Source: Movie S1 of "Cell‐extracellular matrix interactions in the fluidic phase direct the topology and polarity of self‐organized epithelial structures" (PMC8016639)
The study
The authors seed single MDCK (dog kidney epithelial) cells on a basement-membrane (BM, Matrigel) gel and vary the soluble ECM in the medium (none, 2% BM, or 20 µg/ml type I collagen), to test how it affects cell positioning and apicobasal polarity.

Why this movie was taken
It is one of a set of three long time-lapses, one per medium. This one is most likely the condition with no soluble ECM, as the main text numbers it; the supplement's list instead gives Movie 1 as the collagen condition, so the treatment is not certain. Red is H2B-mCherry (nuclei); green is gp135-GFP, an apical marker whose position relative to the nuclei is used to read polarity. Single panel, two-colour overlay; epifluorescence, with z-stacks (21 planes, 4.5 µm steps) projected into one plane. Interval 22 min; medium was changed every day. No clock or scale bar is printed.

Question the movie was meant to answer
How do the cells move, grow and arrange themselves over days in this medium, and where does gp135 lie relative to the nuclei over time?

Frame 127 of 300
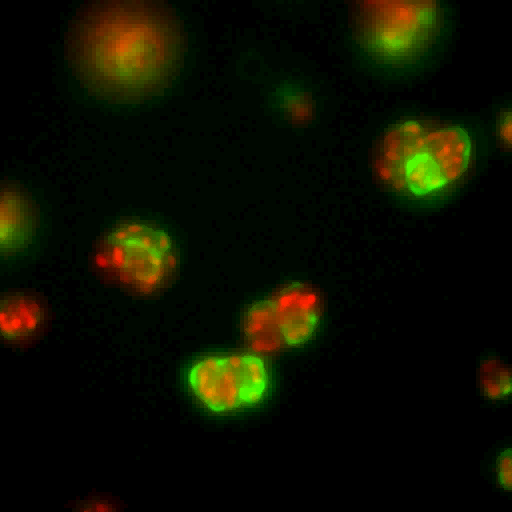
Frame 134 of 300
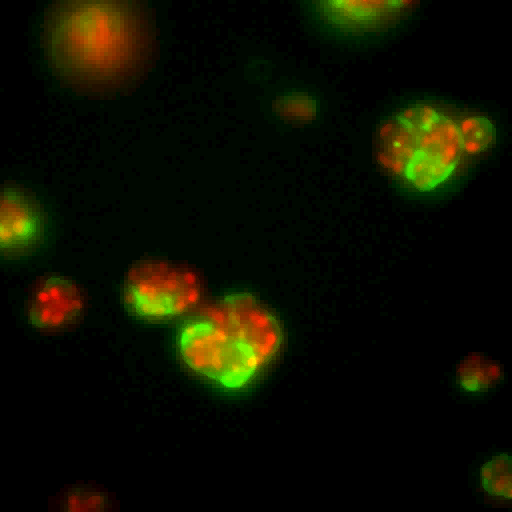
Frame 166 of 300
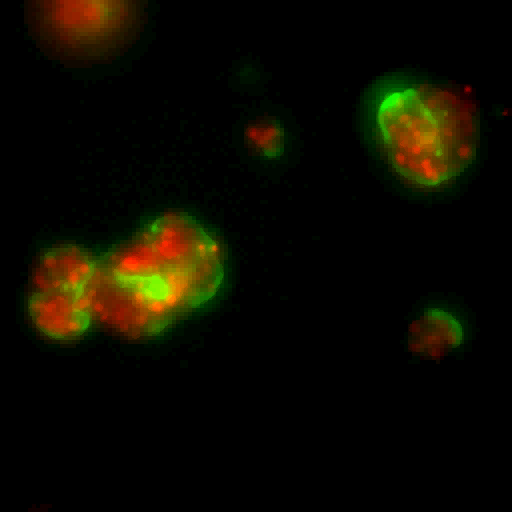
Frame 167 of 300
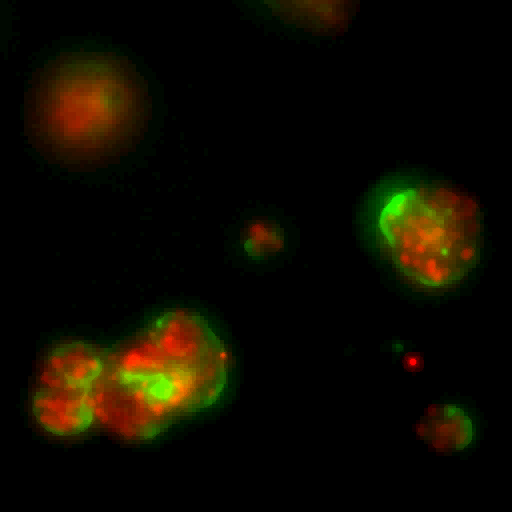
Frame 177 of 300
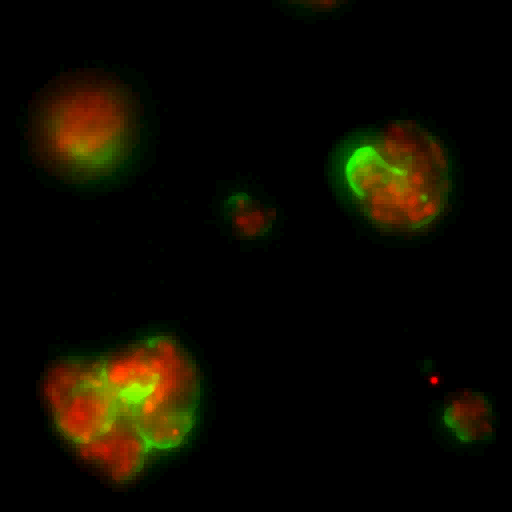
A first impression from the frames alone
Outer gp135 surfaces caught at a fusion seam condense into one lasting internal domain. Seen: gp135 rims face the closing gap at 134, several gp135 lines cross the new body at 137, a band follows the old boundary at 146, and a compact patch flanked by nuclei is present from 154 and persists. Inference: fusing apical-out groups may make a central apical domain by trapping and gathering existing outer membrane, instead of (or as well as) new vesicle delivery at a two-cell contact, which is the usual MDCK route. The projection cannot prove that the patch is enclosed, and a patch on the top surface could look the same.

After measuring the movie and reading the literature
Apical marker gathers where kidney cell clumps merge
At one of three joins followed between merging clumps of kidney cells, an outer-surface protein bordering the gap was followed by a bright band at the join and then a lasting patch in the middle, but the other two joins did not keep theirs and whether old outer membrane was trapped could not be tested.

What could not be tested comes first. Without surface label, optical sections or a tracer, this projected movie cannot show whether old membrane was reused, whether the patch is enclosed, or whether a lumen forms.

What is seen is one event. Two kidney cell groups carrying gp135 on their outside meet at frames 134-136. gp135 borders the gap on both sides, a band lies along the join one or two frames later, and by 154 there is one patch near the centre. From 140 to 154 the band and the patch are one tracked object (IoU 0.62-0.87), but the contact step is weak (0.41) and 136-139 is ambiguous. The patch moves from about 0.3 to 0.15-0.2 body radii from the centre and a bright internal patch remains to the end.

Several measurements go against the reading. Patch area falls 44% from 147 to 152 but shows no net fall from 140, and its elongation does not drop steadily. Nuclear signal also rises in the centre: the green excess over red peaks at 1.76 at 144 and is 1.04 at 158, and rim signal partly returns. Nuclei overlap the patch, so a top or bottom surface remains possible. Green appears rescaled in every frame, so movement cannot be told from removal and renewal.

Of three joins followed in this movie, one kept a patch. At another, a bright line at 112 was on the outer rim by 117-121; at the third, the seam line faded between 250 and 270. At least four other joins were not scored. One aggregate drew an outer cap inward at 176-197 with no new partner visibly joining until about 194-197, so inward folding may not need a join. In two other movies I saw no clear repeat, on sampled frames.

The paper prints this field in Fig 2A, band on Day 3 and patch on Days 4-5, but says only that clusters merged without general polarity. The nearest opened paper, PMC4149355, shows MDCK sheets folding so that their apical face is enclosed; PMC12238380 shows lumens starting when cells meet. What is left as new is one case of a lasting internal patch that traces back to a band at a join between two groups with outer gp135. Its mechanism is open, and I put the novel reading at 0.2.

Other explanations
1. Usual route, about 30%: outer gp135 is taken up and new gp135 delivered to fresh cell contacts. For: established in MDCK doublets (abstracts only); rim falls while the core rises to 152. Against: the band is bright almost at contact. Not excluded, as amounts cannot be compared.
2. Patch on an upper or lower free surface, about 25%. For: maximum projection; nuclear signal over the patch 1.4-2.0 times the mean; the left group already had a broad patch across its face at 132-134. Against: it stays near the middle through rotation and growth to 300.
3. gp135 already inside the left group, about 5%: arcs cross its middle at 127-131.
Intensity scaling alone: cannot create the band's shape or position, but limits every statement on amount.
Counter-cases to 'a join makes a domain': 108-124, bright line between the groups at 112 is on the outer rim by 117-121. 246-300, seam between upper and lower bodies: 95th percentile in the seam box 117-123 at 248-250, 65 at 270, 80 at 300, no compact patch; the ratio to the box median does rise again to 2.27 at 300, so the loss is judged mainly from the images.

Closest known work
Nearest opened: PMC4149355 (passages): an MDCK sheet under collagen folds from its edge, polarity is kept and the gp135 face always faces inside, so existing apical surface is enclosed into a lumen. Same principle; one sheet under gel, not two aggregates.
PMC12238380 (opened, passages): MDCK podocalyxin lumens nucleate after division or when cells meet, and lumens fuse later; does not start from outer caps in the passages read.
PMC13405224 (opened, passages): apical-out MDCK spheroids revert to apical-in by apoptotic cavitation; different route.
PMC8016639 (source, opened): gp135 moves from outer layer to inside in BM and collagen; no link to a join.
Abstracts only, not opened: PMC11609601 and PMC4822036 (uptake and delivery to the two-cell contact), PMC13547361 (preassembled intracellular apical compartments), PMC8097322 (airway organoid fusion).
Left as new: one event in which a lasting internal gp135 patch traces back to a band at a join of two groups with outer gp135.

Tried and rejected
Total gp135 across fusion as a test: rejected, green appears rescaled and clipped. Bleed-through as the reason nuclei overlap the patch: unlikely, bright rim green mostly carries low red, though the rim is also thinner. Splice: no jump within 134-166. A join always makes a domain: rejected by 2 of 3 joins. Fusion needed: not supported, 1 cap moved inward with no new partner visibly joining at the time. Steady condensation from 140: not supported by area or eccentricity. Other joins (left group 104-125; upper right 112-142; third group 166-177; left and upper bodies from 246) were seen but not scored to an outcome. Body totals from 159 were dropped because a neighbour enters the mask.

